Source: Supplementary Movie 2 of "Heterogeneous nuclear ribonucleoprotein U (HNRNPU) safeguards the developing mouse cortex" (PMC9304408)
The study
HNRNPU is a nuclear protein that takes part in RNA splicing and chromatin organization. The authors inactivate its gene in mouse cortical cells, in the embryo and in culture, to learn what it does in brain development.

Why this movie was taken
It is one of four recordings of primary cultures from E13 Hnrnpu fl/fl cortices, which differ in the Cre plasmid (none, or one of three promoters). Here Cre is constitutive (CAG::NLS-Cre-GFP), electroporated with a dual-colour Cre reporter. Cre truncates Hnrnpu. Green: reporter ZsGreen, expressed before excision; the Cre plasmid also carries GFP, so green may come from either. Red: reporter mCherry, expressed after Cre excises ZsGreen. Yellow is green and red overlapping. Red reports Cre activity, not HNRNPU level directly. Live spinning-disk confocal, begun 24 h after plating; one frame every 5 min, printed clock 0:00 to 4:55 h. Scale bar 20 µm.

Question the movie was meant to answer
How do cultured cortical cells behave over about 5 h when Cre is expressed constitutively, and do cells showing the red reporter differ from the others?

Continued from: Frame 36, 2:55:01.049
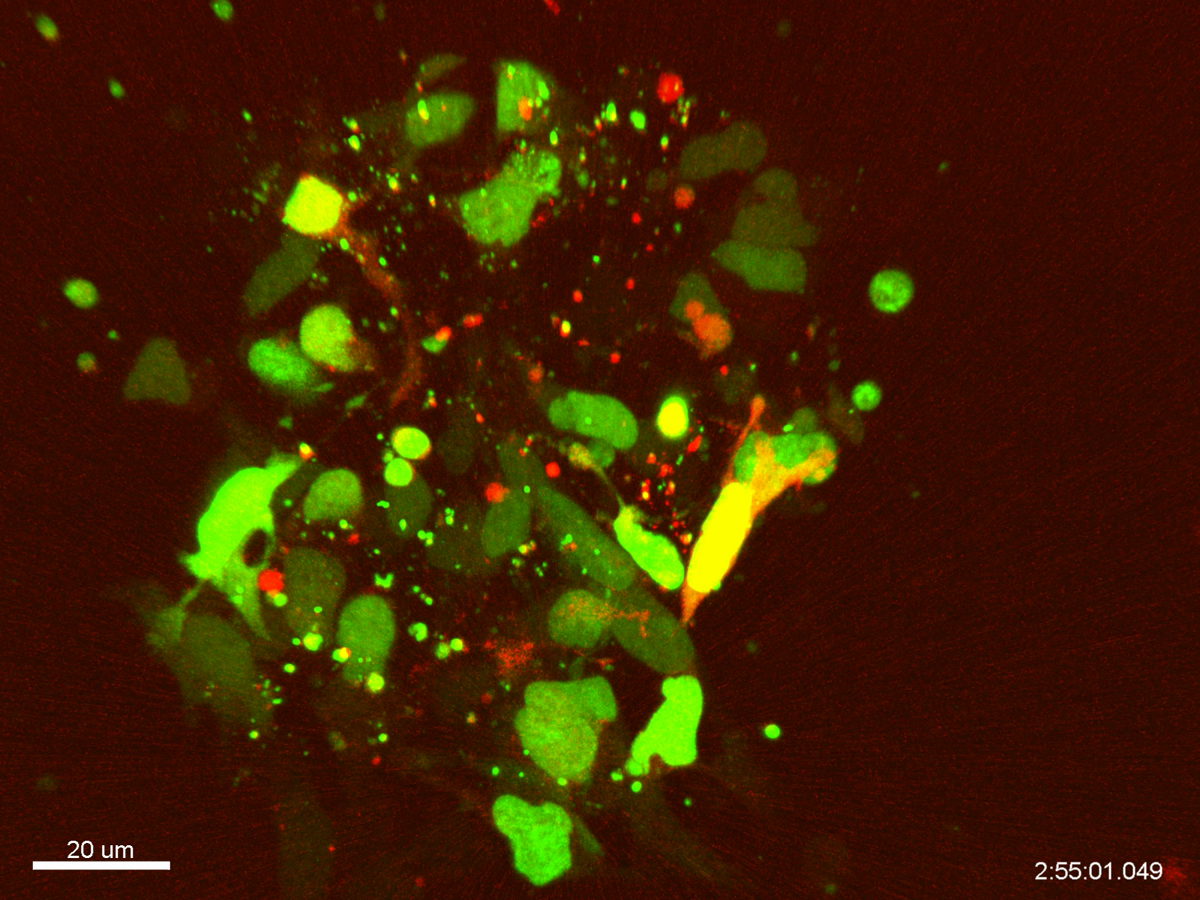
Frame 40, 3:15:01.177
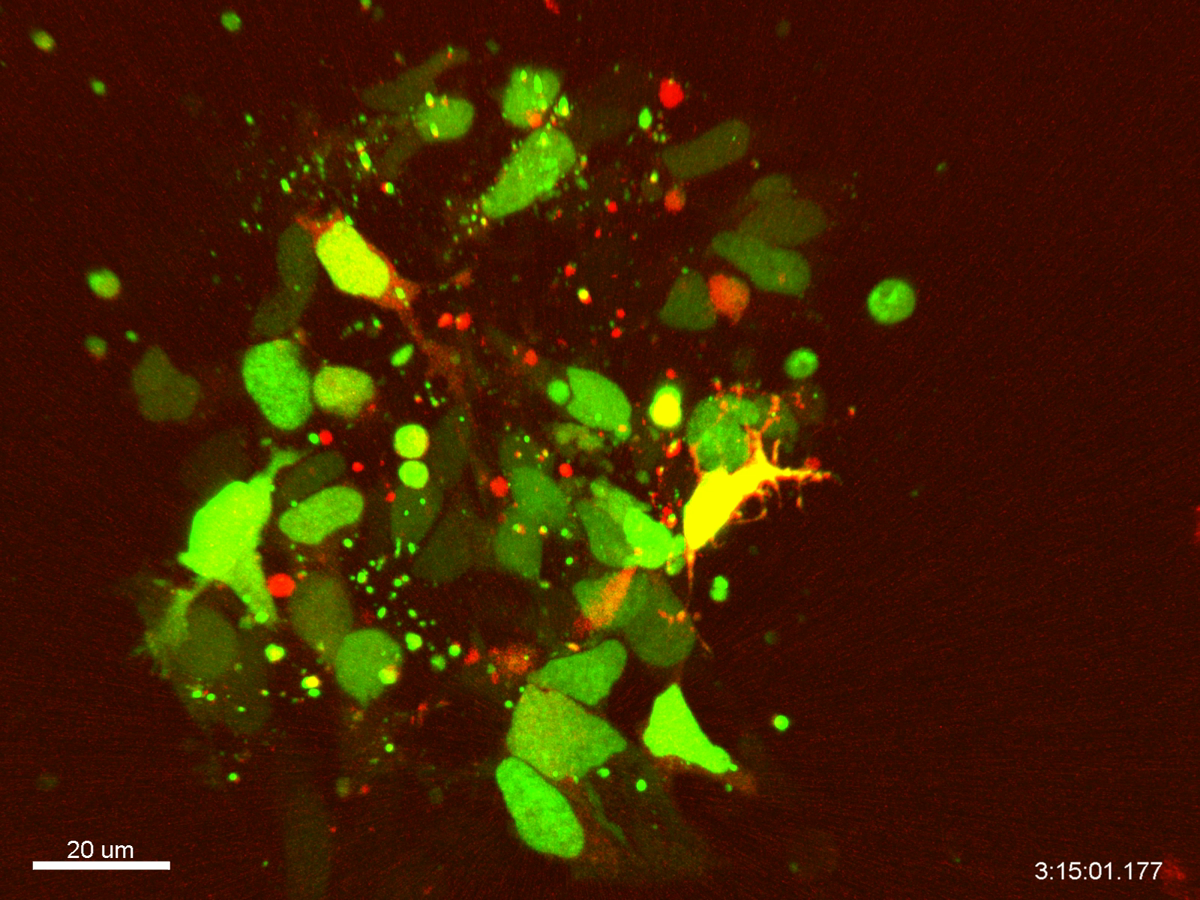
One recombined cell completes a delayed nuclear jump while another shows its first sign of trouble. The upper-edge cell's mCherry process first explores, forking by 3:05 into a side branch and an inward branch while the nucleus changes shape but stays put. The side branch then shrinks, and by 3:15 the nucleus has jumped about 11 µm into the thickened inward process, leaving a short mCherry tail behind, the clearest two-stroke migration so far. Contraction behind the nucleus and microtubule pulling ahead probably drive it.

The cell bordering the right-hand column stalls and its nucleus appears to leak. Its body rounds up and its tail shortens by 3:05; between 3:05 and 3:15 ZsGreen/GFP, until now concentrated in the nucleus, floods the cytoplasm and branches, while the broad front becomes many fine, branched spikes over its neighbours. The nuclear envelope can become permeable early in apoptosis (PMC7184752), so this may be the start of death. Envelope breakdown at mitosis would look similar, and the body is still whole.

The ZsGreen/GFP-only cell at its rear, briefly a spindle, turns angular and lobed again. The frayed mCherry patch gains a smooth, tapered wedge beside it, making death of that lower cell less likely.

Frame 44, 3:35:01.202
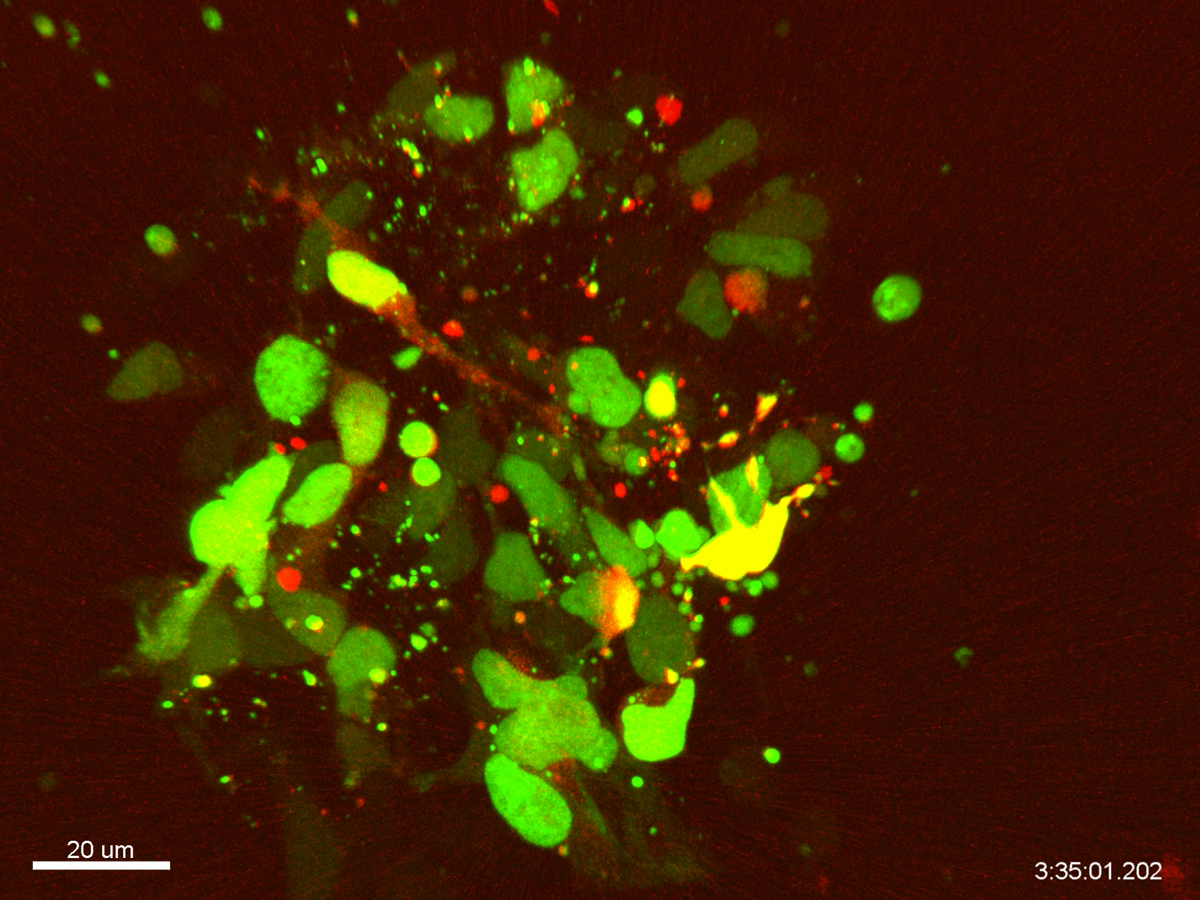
The recombined cell bordering the right-hand column is losing its processes. Its spikes become beaded by 3:30, and by 3:35 only a few thick ones remain, with detached mCherry-bearing beads beyond them and a compact crescent-shaped body. Coming 15–20 minutes after ZsGreen/GFP escaped its nucleus, this looks like early degeneration, though forceful retraction before a division could also leave beads. The ZsGreen/GFP-only cell touching its rear breaks into spheres from 3:20, probably apoptosis. It is the cell that was scalloped an hour ago, so that lobing may have been an early sign of damage after all. Local damage is thus not restricted to mCherry cells.

The upper-edge cell stays healthy-looking. Its leading process lengthens to about 25–30 µm and a trailing one extends by 3:35, while its nucleus stretches but advances only slightly, as expected between jumps.

The lower recombined cell regains a compact double-positive core by 3:35, supporting an earlier focus change rather than death. Below it, a bright cell's nuclear region bends around weak mCherry cytoplasm, suggesting it too has recombined.

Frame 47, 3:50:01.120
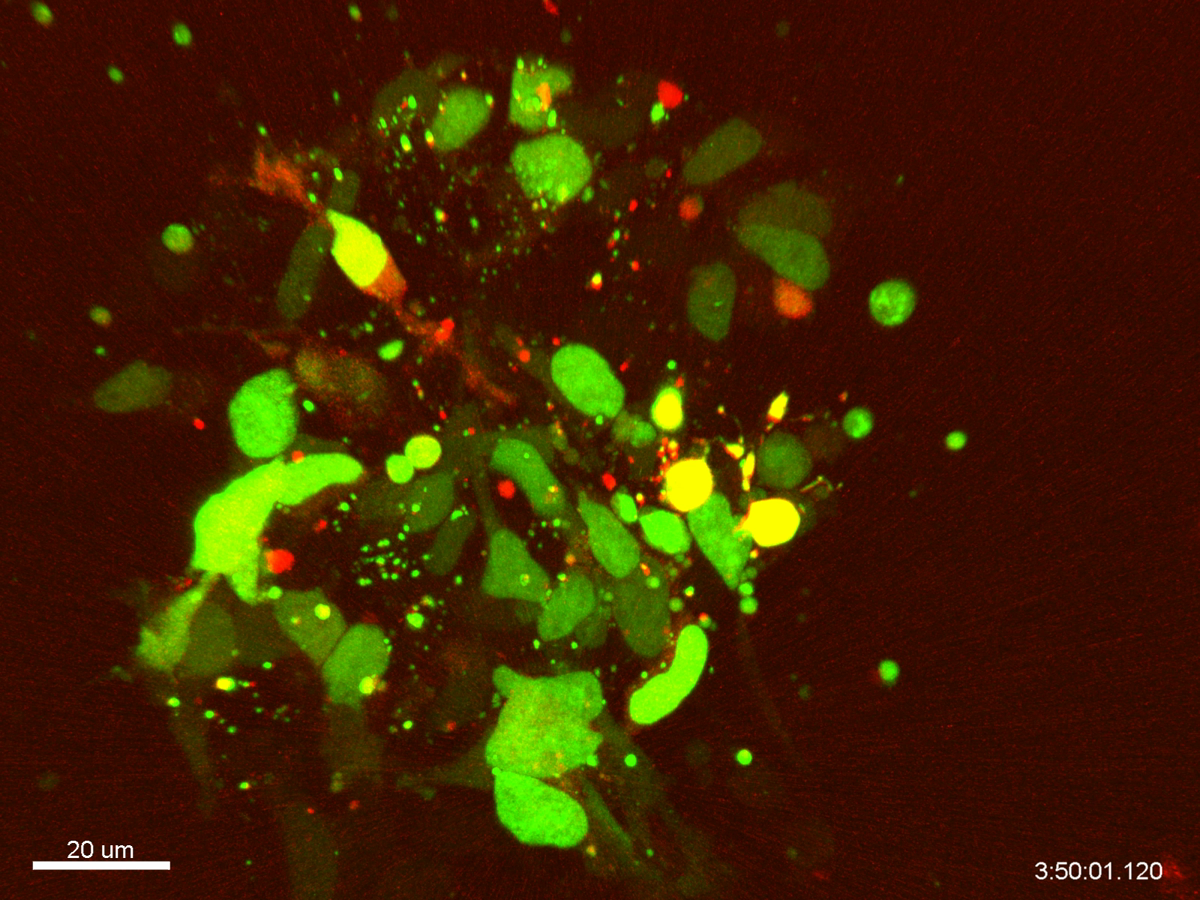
The recombined cell bordering the right-hand column breaks in two, most likely through apoptosis. Its crescent-shaped body becomes bilobed by 3:40, then separates into two similar smooth spheres about 7 µm across, whose centres lie about 13 µm apart by 3:50, while its process remnants stay beaded and disconnected. Contractile blebbing by actomyosin could split a dying cell this way, and the detached processes favour that. Cytokinesis remains a real alternative: the halves are nearly equal, and they part about 25–35 minutes after the nuclear signal spread through the cell, close to the pace of the division seen earlier. The signal is too bright to reveal chromosomes, so the frames cannot exclude a faulty mitosis. Either way, the cell had been migrating an hour before.

The upper-edge recombined cell instead shifts its investment rearward: its trailing process spreads into a broad, ruffled mCherry fan, while its leading process shortens and its nucleus edges back about 4 µm. That looks like another change of polarity.

The lower recombined cell loses its compact core, then its cytoplasm, without fragments, so it probably left focus again. Below it, the curved bright nuclear region straightens into a smooth rod by 3:50, consistent with reversible squeezing rather than damage.

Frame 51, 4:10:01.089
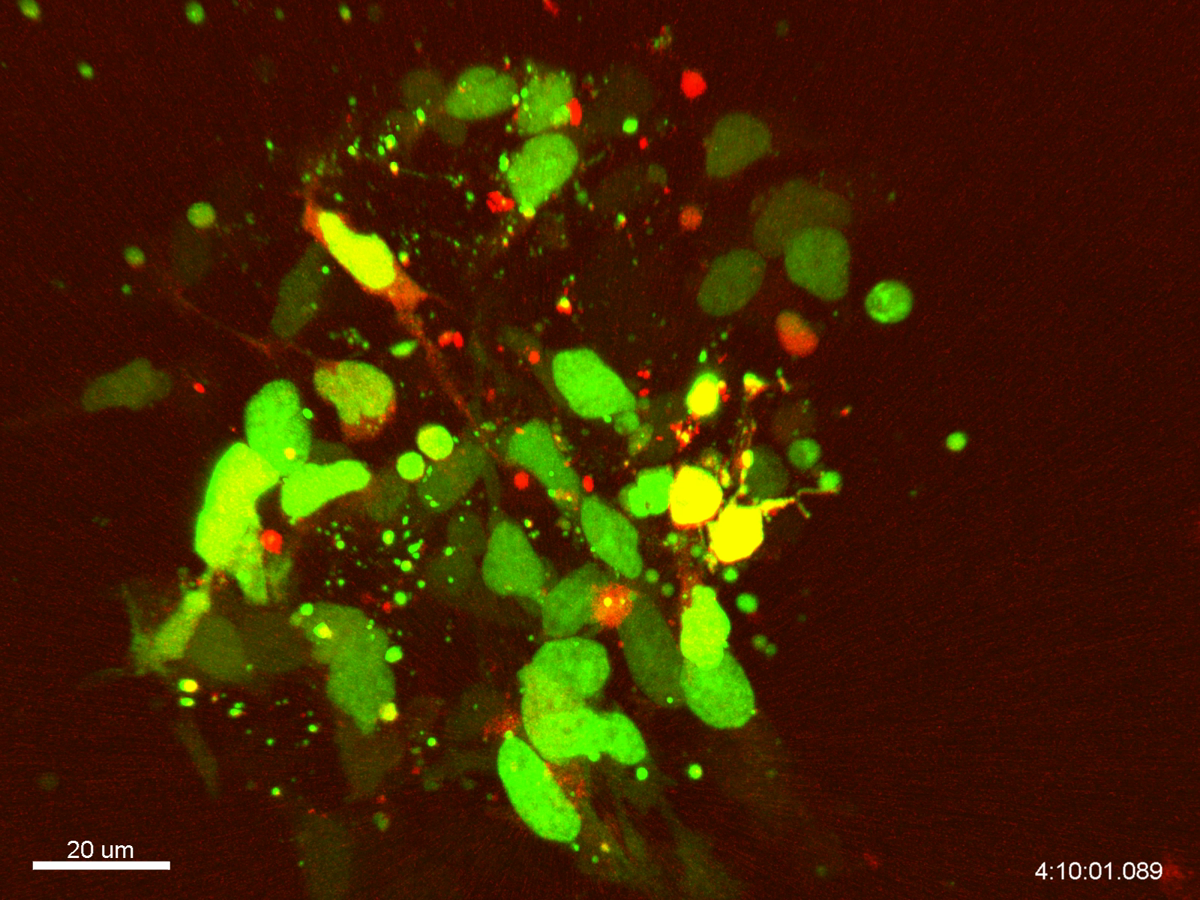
A recombined cell moves its nucleus toward the right-hand column. The bright rod seen at 3:50 advances about 8 µm and shortens into a plump body by 4:10, while mCherry cytoplasm stretches ahead of it. Its mCherry has been rising for over half an hour, so recombination reports itself here while the cell is still mobile. A ZsGreen/GFP-only neighbour becomes spindle-shaped and slides steadily past in the opposite direction, by about 20 µm, so both groups still migrate.

The two double-positive spheres come back together, touching from 4:00, with centres about 7 µm apart by 4:10. Neither breaks further, and one turns angular with a forked process attached. My apoptosis reading is therefore less secure: a late division, or a body still joined by a thin bridge, now competes with it.

The upper-edge cell withdraws its rear fan to a spike and regains a thin leading process of about 25 µm, while its nucleus stays put; the rearward polarity was temporary.

Between that cell and the bright group below it, another recombined cell returns to focus from 4:00, with a bilobed nuclear region and a long, thin process. It has been present for hours as a rounded nucleus with faint, granular mCherry beside it, so it is not a newcomer.

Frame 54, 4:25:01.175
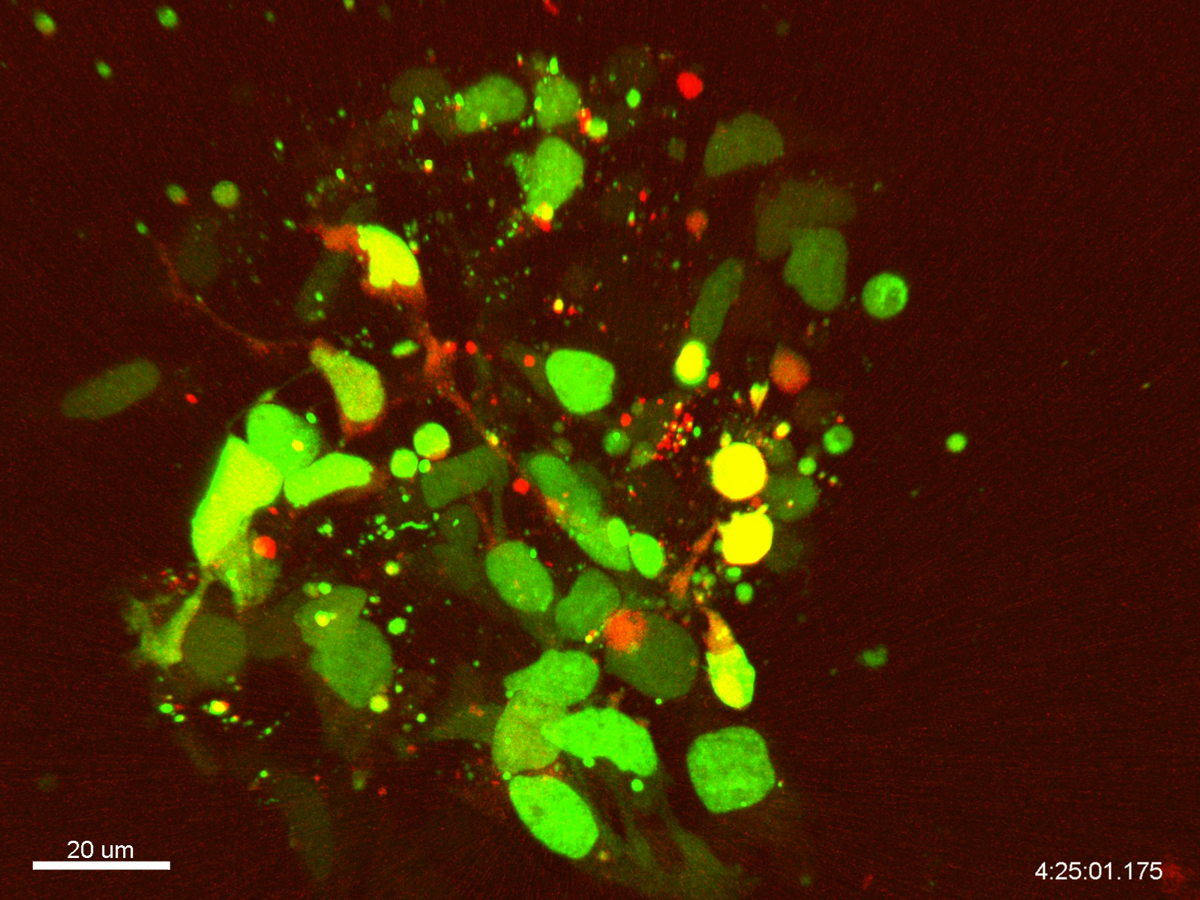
The two double-positive halves of the broken recombined cell round up again instead of spreading. By 4:25 the upper one is a smooth sphere about 8 µm across, and the lower one has lost its forked process, keeping only short spikes. Daughters of a division would be expected to respread, so this tips the balance back toward apoptosis, though neither half has fragmented further. The dying ZsGreen/GFP-only cell beside them also parts into two smooth ovals.

Just below, the recombined cell that had advanced toward the column reverses. Its nucleus retreats about 8 µm, and the mCherry process it leaves behind thins until the link is no longer visible. Its ZsGreen/GFP-only neighbour moves outward even farther, about 11 µm, and broadens.

The upper-edge recombined cell advances its nucleus about 6 µm by 4:20, then stops as it bends. An mCherry swelling grows in the process some 16 µm ahead. In migrating neurons, such swellings often precede a nuclear jump, so it is probably preparing one.

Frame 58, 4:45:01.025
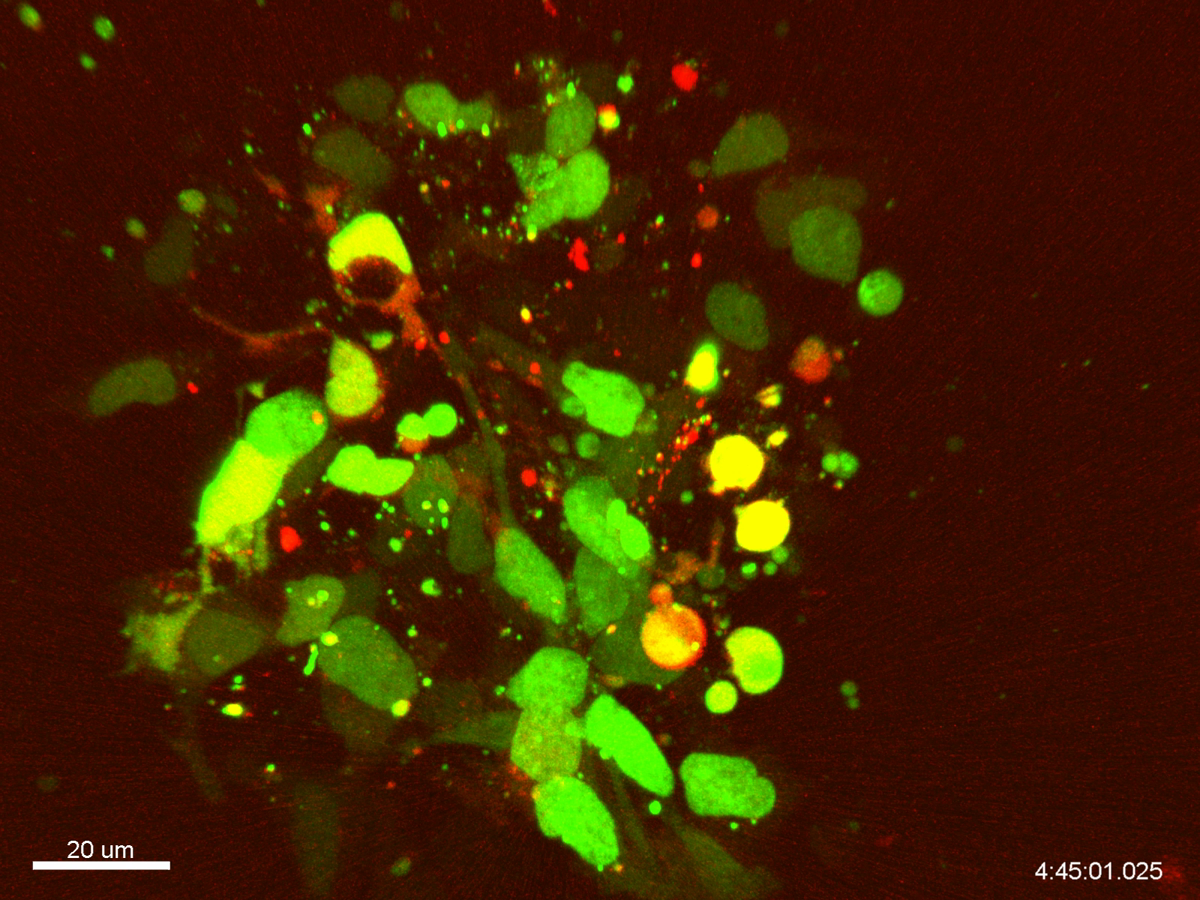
Two more recombined cells now look damaged. Below the paired double-positive spheres, a tapered cell with an mCherry-rich end, the one that had advanced and then retreated, keeps its outline until 4:30. By then ZsGreen/GFP has already spread from its nucleus into that end. It becomes lobed by 4:35, loses its process and separates by 4:45 into a rounded body and a smaller sphere. This rapid, unequal breakup favours apoptosis over division, and repeats the order seen in the cell that formed the paired spheres: the nucleus leaks first, then the body breaks. Beside it, a granular mCherry body, probably the lower recombined cell that has slipped in and out of focus, becomes a smooth double-positive sphere about 9 µm across with a bud. Rounding and blebbing are likely, but its rising signal may also reflect entry into focus. The paired spheres still do not respread, which further weakens the division reading.

The upper-edge cell has not made the jump I anticipated: its nucleus stays near its earlier position despite the swelling ahead. By 4:45 an mCherry rim encloses a dark, round space that indents the nucleus, perhaps a vacuole or an unlabelled cell pressing in.

In the lower cluster, a ZsGreen/GFP-only cell draws in a narrow rear lobe and becomes a smooth spindle, consistent with its nucleus clearing a tight gap.

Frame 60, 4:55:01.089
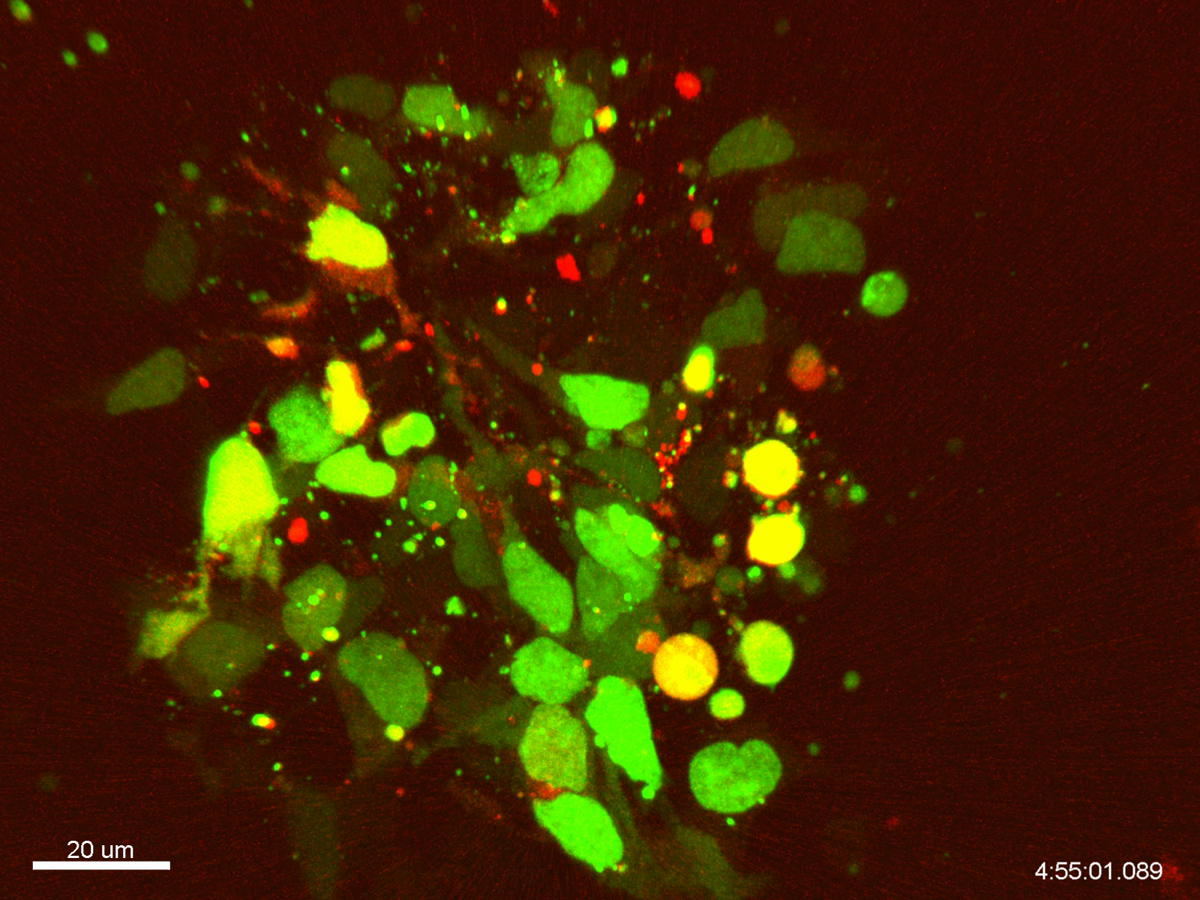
Another recombined cell now appears to be dying. The cell below the upper-edge cell keeps its long mCherry process until 4:45, but by 4:50 the process is short and thick, and by 4:55 it is separate pieces while the body narrows and brightens. The first dying mCherry cell followed the same sequence, so apoptosis is likely, with shrinkage concentrating existing reporter.

The upper-edge cell survives, but its dark round space is gone by 4:50, which favours a transient indentation or vacuole. Its nucleus shifts about 3 µm outward and its inward process becomes beaded, so the predicted jump does not happen.

The double-positive spheres stay round apart from small passing bulges, without respreading, which fits dying cells better than dividing ones. The ragged cell at the top is unchanged almost four hours after it shrank, far longer than its neighbour's division took, so it was probably dying rather than stalled in mitosis. Other ZsGreen/GFP-only cells mostly keep changing shape as intact bodies.

Over five hours, recombined cells could migrate yet seemed to collapse more often. In the Tbr2- and Ta1-Cre recordings most mCherry cells keep their bodies and branches to the end, although one Ta1-Cre cell rounds up and vanishes. In the no-Cre recording a few cells also round up or fragment. With few cells, overlapping focus and different Cre doses, the excess cannot be assigned to HNRNPU loss.

